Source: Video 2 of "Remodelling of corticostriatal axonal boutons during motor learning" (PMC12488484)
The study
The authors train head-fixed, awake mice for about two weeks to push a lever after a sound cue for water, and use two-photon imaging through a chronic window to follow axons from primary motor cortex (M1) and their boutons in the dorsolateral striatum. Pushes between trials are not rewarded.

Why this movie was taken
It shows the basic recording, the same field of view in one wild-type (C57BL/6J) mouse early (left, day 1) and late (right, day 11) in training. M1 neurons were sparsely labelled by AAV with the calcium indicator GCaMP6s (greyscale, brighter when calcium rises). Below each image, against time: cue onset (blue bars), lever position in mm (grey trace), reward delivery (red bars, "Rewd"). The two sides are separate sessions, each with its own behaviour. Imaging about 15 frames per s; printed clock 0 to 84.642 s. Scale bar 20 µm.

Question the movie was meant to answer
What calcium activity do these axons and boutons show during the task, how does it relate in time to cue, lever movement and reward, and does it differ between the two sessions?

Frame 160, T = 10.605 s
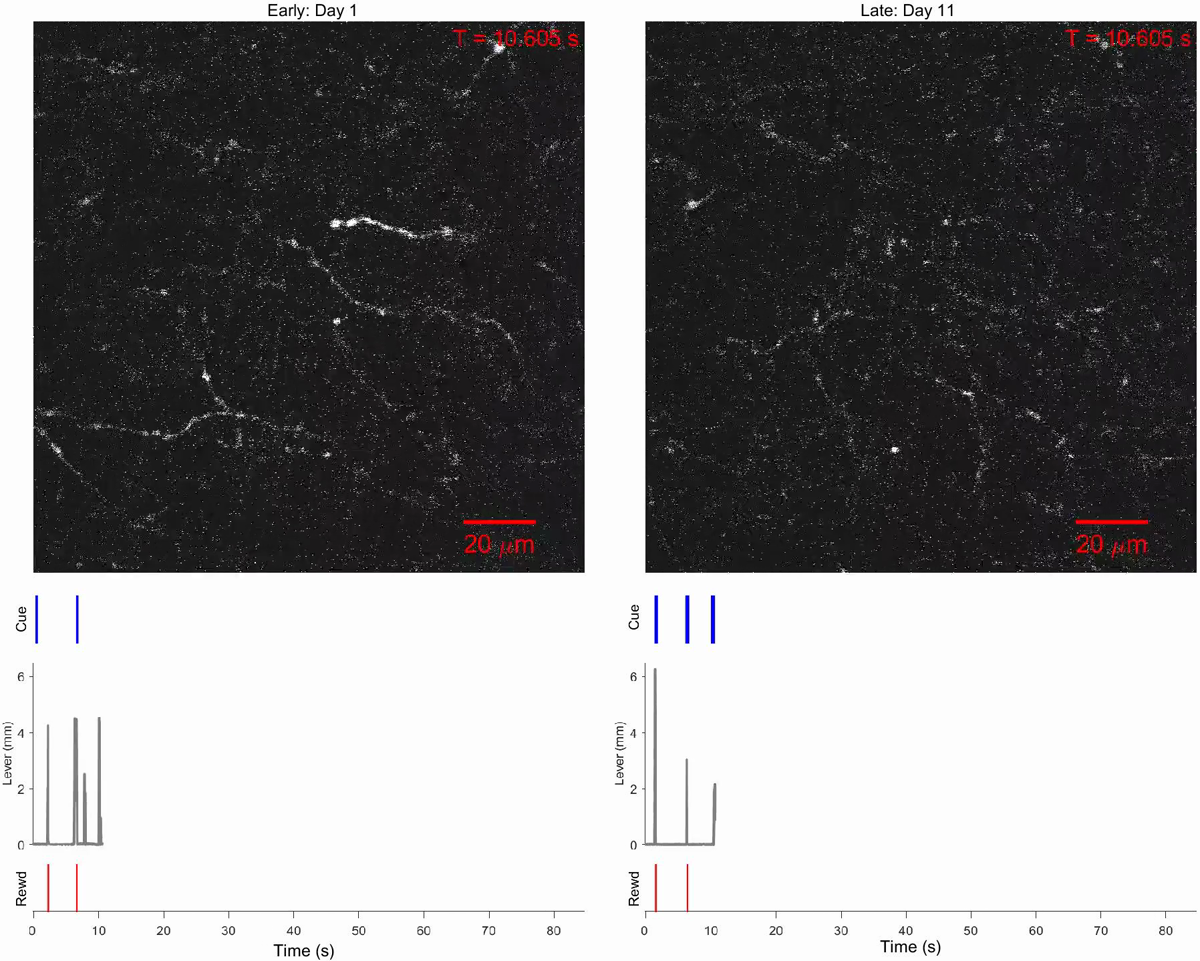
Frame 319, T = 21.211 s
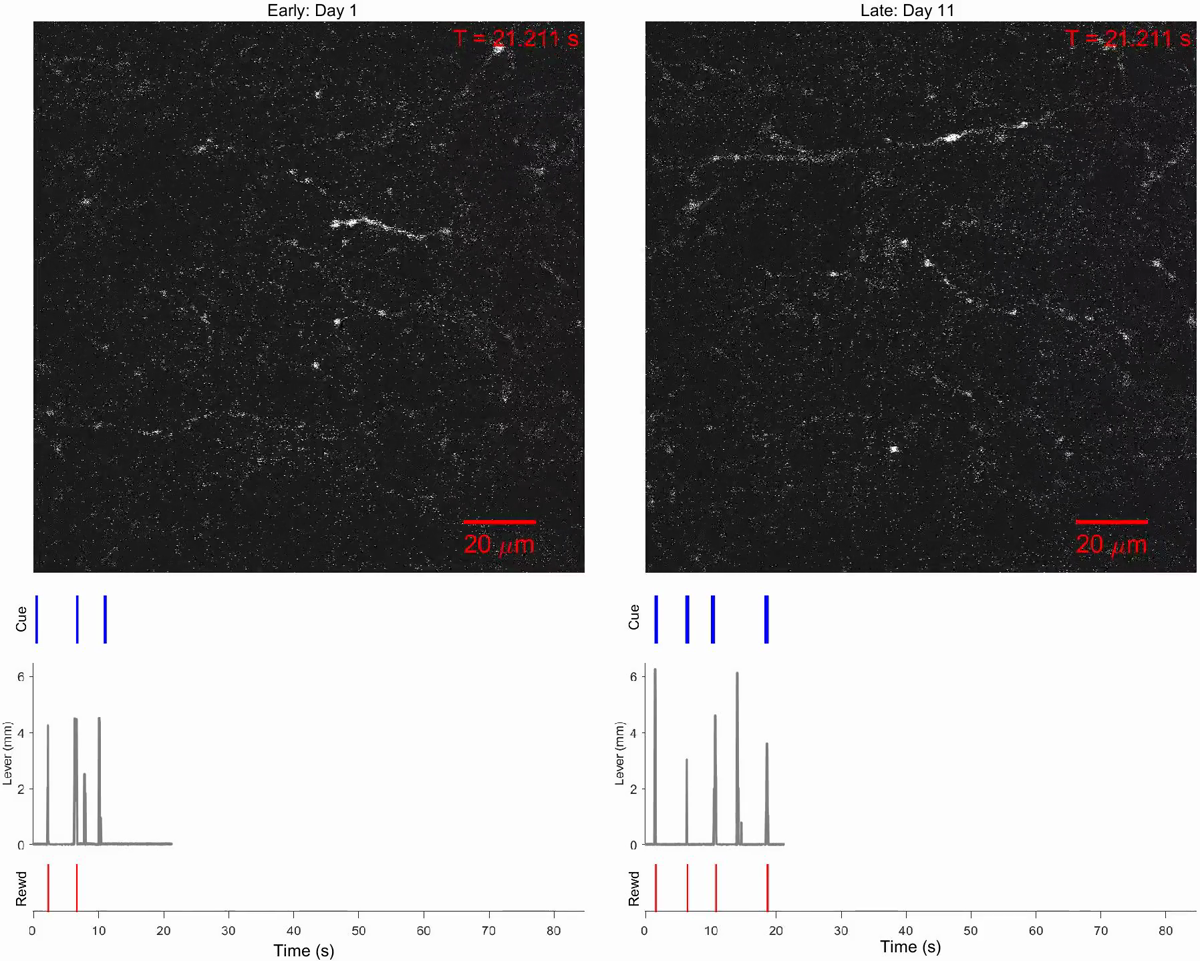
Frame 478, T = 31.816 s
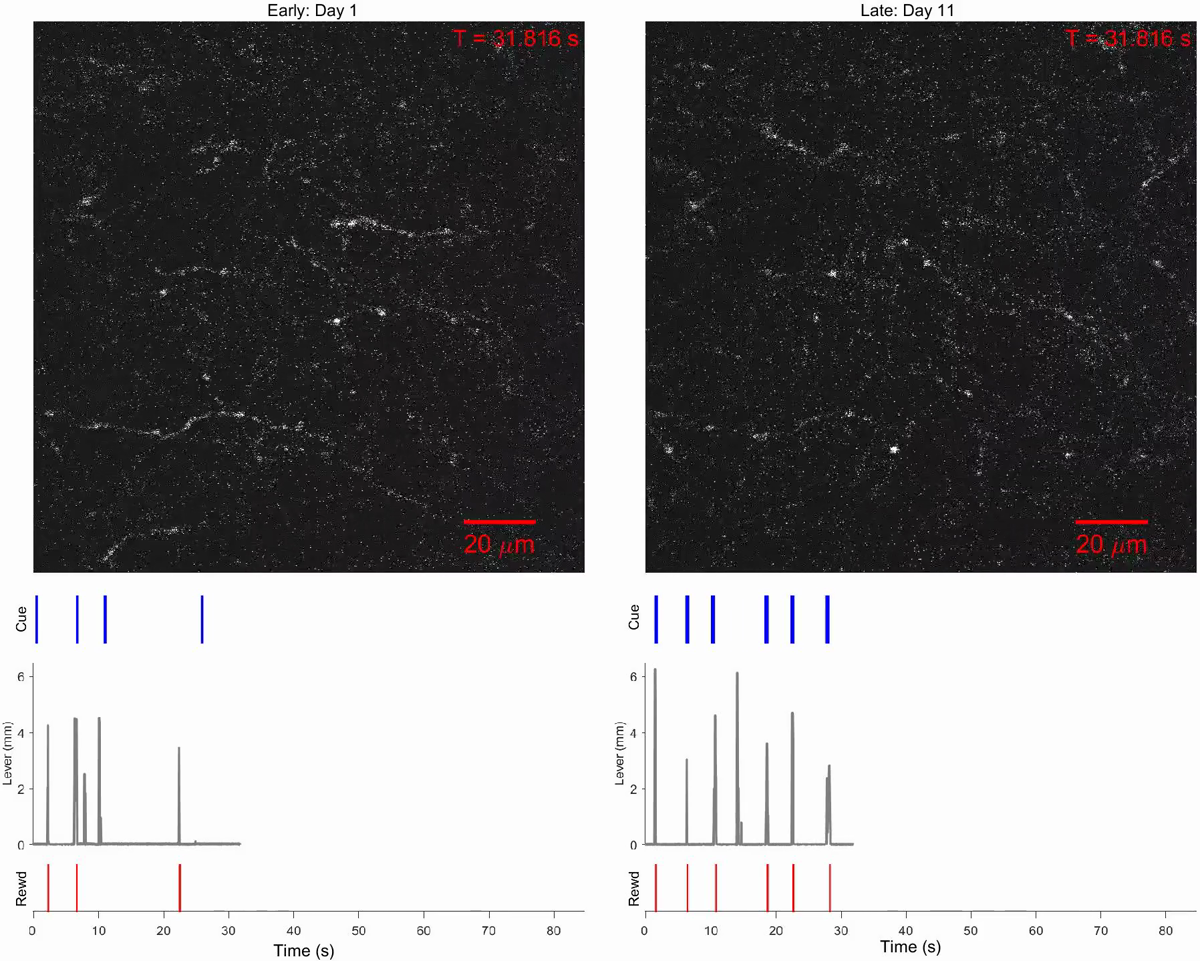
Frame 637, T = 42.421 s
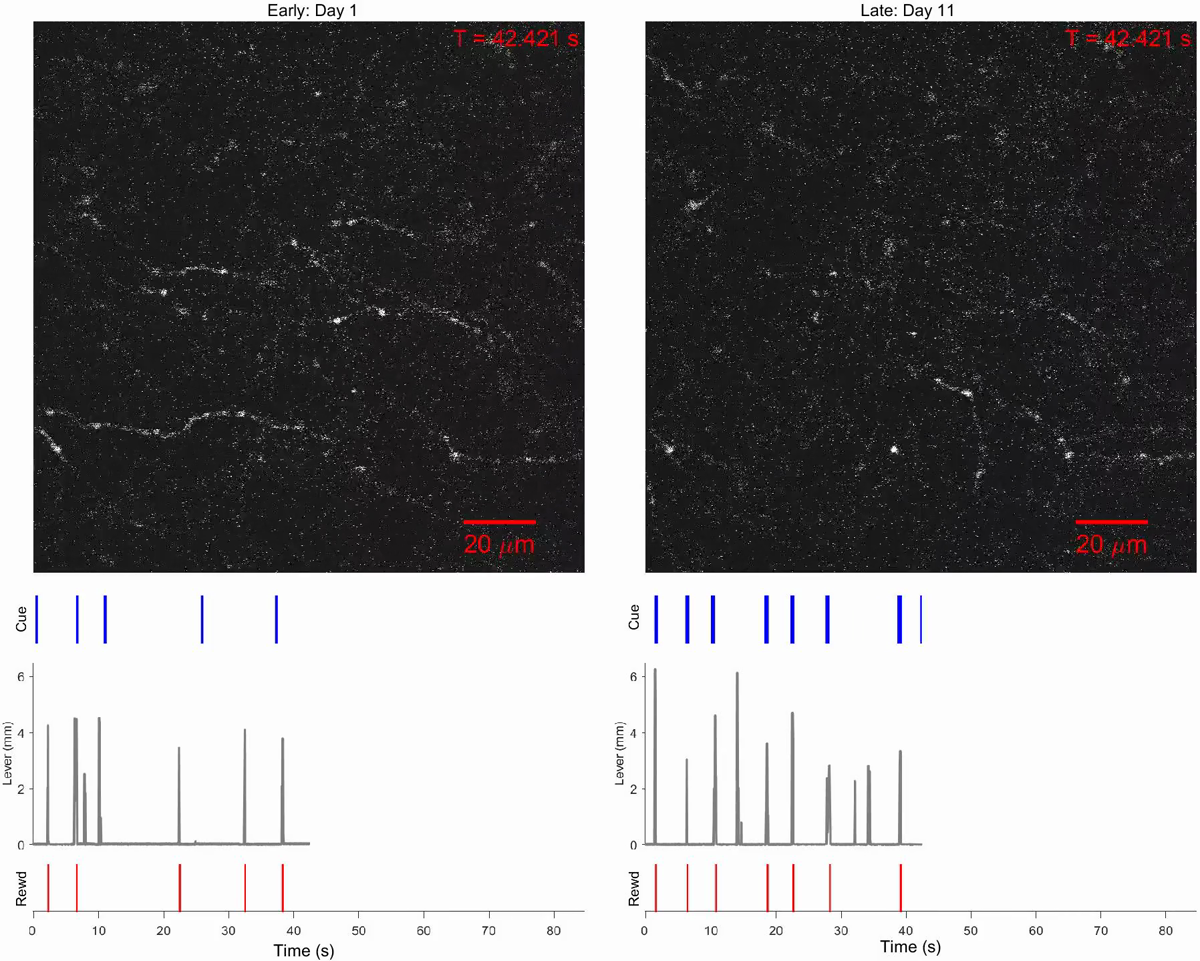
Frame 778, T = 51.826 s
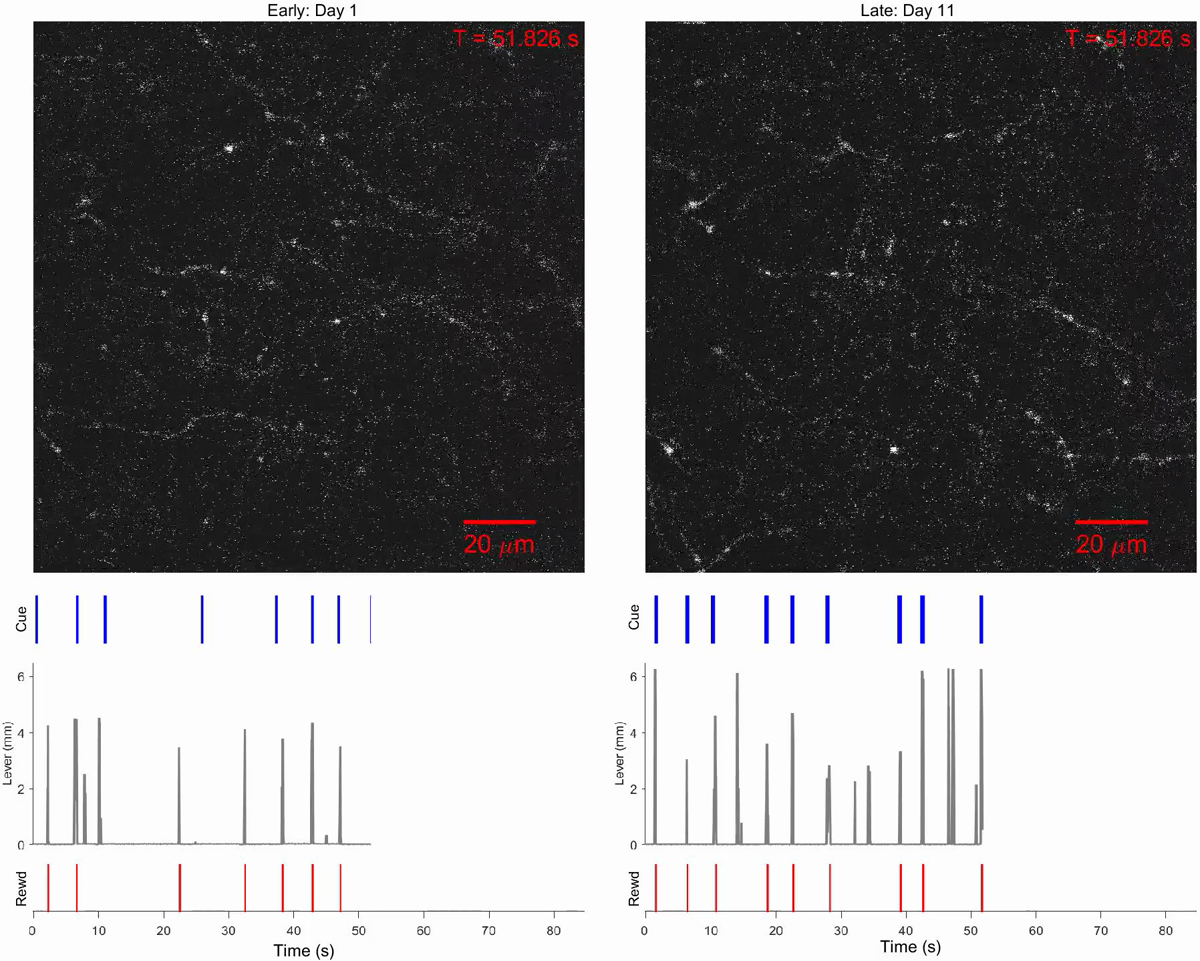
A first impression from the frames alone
Largest shared bursts follow unrewarded pushing. Seen: the field-wide bursts at about 8.3, 10.7, 56 and 74.5 s each begin within about 1 to 2 s of the start of unrewarded pushing, whereas rewarded pushes give smaller or patchy rises. On day 11, unrewarded pushes are followed by no comparable burst, and the field is nearly silent by frame 762. Inference: this may be a response to an unexpected missing reward, or wider body movement that accompanies untrained pushes.

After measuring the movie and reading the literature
Early unrewarded pushes precede the biggest axon bursts
In one mouse on its first training day, four of five unrewarded lever pushes were followed within half a second of their end by the four largest waves of axon activity, but all five also came soon after another push, so the missing reward cannot be named as the cause.

The cause cannot be tested in this clip. On day 1 all five unrewarded pushes or clusters began within 1.7 s of another push, while all eleven rewarded ones were isolated by at least 3.8 s. Lack of reward and bouts of repeated pushing are the same events here, and the authors' own 3 s baseline rule would drop all five.

The observation itself is real. After four of five unrewarded pushes or clusters, in three episodes, more than half of the segmented axon pieces became active together, against a mean of 21%. My first window let some pushes borrow the next one's rise; corrected, the mean rise was 12.7 grey levels against 2.8 for rewarded pushes. The small pair at 53.7 s gave only 3.7, and aligned to push start the groups overlap. Push size does not explain the difference. The picture hardly moves and the rises sit on axons and boutons.

The timing needs correcting: onset scattered from 0.7 to 1.7 s after the push began, but stayed at 0.24-0.41 s after it ended. With four events, the shuffle test reaches only its floor of 0.04. This is a lead, not a result.

On day 11, seven unrewarded and fifteen rewarded pushes did not differ (1.6 and 1.8). Large shared rises still occurred late in the clip, not locked to unrewarded pushes. The days may also differ in rule, since no timeout is visible on day 1.

No other movie clearly repeats it. One M1 axon on day 2 is mixed by eye. Thalamic axons do the opposite (28.2 rewarded, 3.9 unrewarded), as in the paper's Fig. 3j; that shows the measure can find a reward-linked response.

The paper already holds the core: boutons tied to unrewarded movements are common early, peak after the push and decline with training (Fig. 2f, Extended Data Figs 3, 4). It also finds equal RM and UM peak amplitudes, which speaks against larger single responses; wider recruitment is my inference. Cue and punishment responses are sparse.

My judgement: a confirmed pattern in one mouse, probably an example of the paper's own result, cause untested. What I did not find there is alignment to push end. Realigning the authors' day-1 sessions to release, using isolated pushes matched for hold time, would settle it.

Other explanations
What drives the bursts (overlaps with the class above):
1. Repeated or held pushing, vigour or wider body movement, about 0.5. For: perfect confound with pushing bouts on day 1; the largest burst follows the longest hold. Against: the brief, small 7.7 s push also had a large burst. On day 11, repeats within 2 s of a previous push (34.2, 51.4, 69.9 and 75.3 s) gave 1.7, 2.9, -3.1, -0.2, so repetition alone is not sufficient late; untested early. In Video 1 (another stage, no calcium) mouth motion mostly lasts longer after rewarded pushes.
2. Missing reward, about 0.15. For: delayed onset, absent on day 11. Against: barely trained animal; in the paper's omission trials delay-reward boutons are near zero (Extended Data Fig. 1c), though those were reward-tuned boutons.
3. Delayed response to the previous reward, about 0.1: first pushes of each episode follow reward by 1-2 s, but most rewards have no burst.
4. Cue, under 0.1: cues at 11.08, 56.56 and 75.10 s come after the rises reach 20%; other cues give -1.6 to 1.4. Cue-only responses are sparse in the paper (Extended Data Fig. 2). Cues may add to the tail.
5. Punishment: no visible day-1 timeout (reward-to-cue 3.5-5.1 s) but longer gaps on day 11 (7.8, 9.0, 10.7 s), so the days may differ in rule. White noise is not displayed. Punishment responses are sparse in the paper.
6. Motion, focus or display artefact, under 0.05; in the paper an inactive bouton shows no movement signal (Extended Data Fig. 15). Z-motion in this clip is not directly excluded.

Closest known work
Nearest opened: PMC12488484 (source). Same: M1 boutons tied to unrewarded pushes, late-peaking, fewer after training, in 8 mice. Left over: alignment to push end (4 events, 1 mouse) and the field-wide view. PMC8856656 (opened, passages): cites Levy et al. 2020 (not opened) for M1 layer 2/3 cells reporting failed or successful reaches but not reward itself; somata, other tasks. Search results only, not opened: PMC11195117 (preprint of the source); PMC10601372 (striatum-projecting layer 5a cells stably encode movement); PMC12851035 (striatal direct-pathway cells active at movement onset and offset; locomotion).

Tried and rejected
Rejected: frame shift, push size, cue as trigger of burst onset. Corrected: the first response window overlapped the next push (redone). Failed: memory error; onset script crashed after one burst, replaced by the 20%-rise measure; automatic reading of Video 4 traces was unusable, so it is judged by eye. In Video 5 the push times were usable but the lever heights were not, so pushes are not size-matched there. Not possible: isolated day-1 unrewarded pushes, body video, whole sessions.

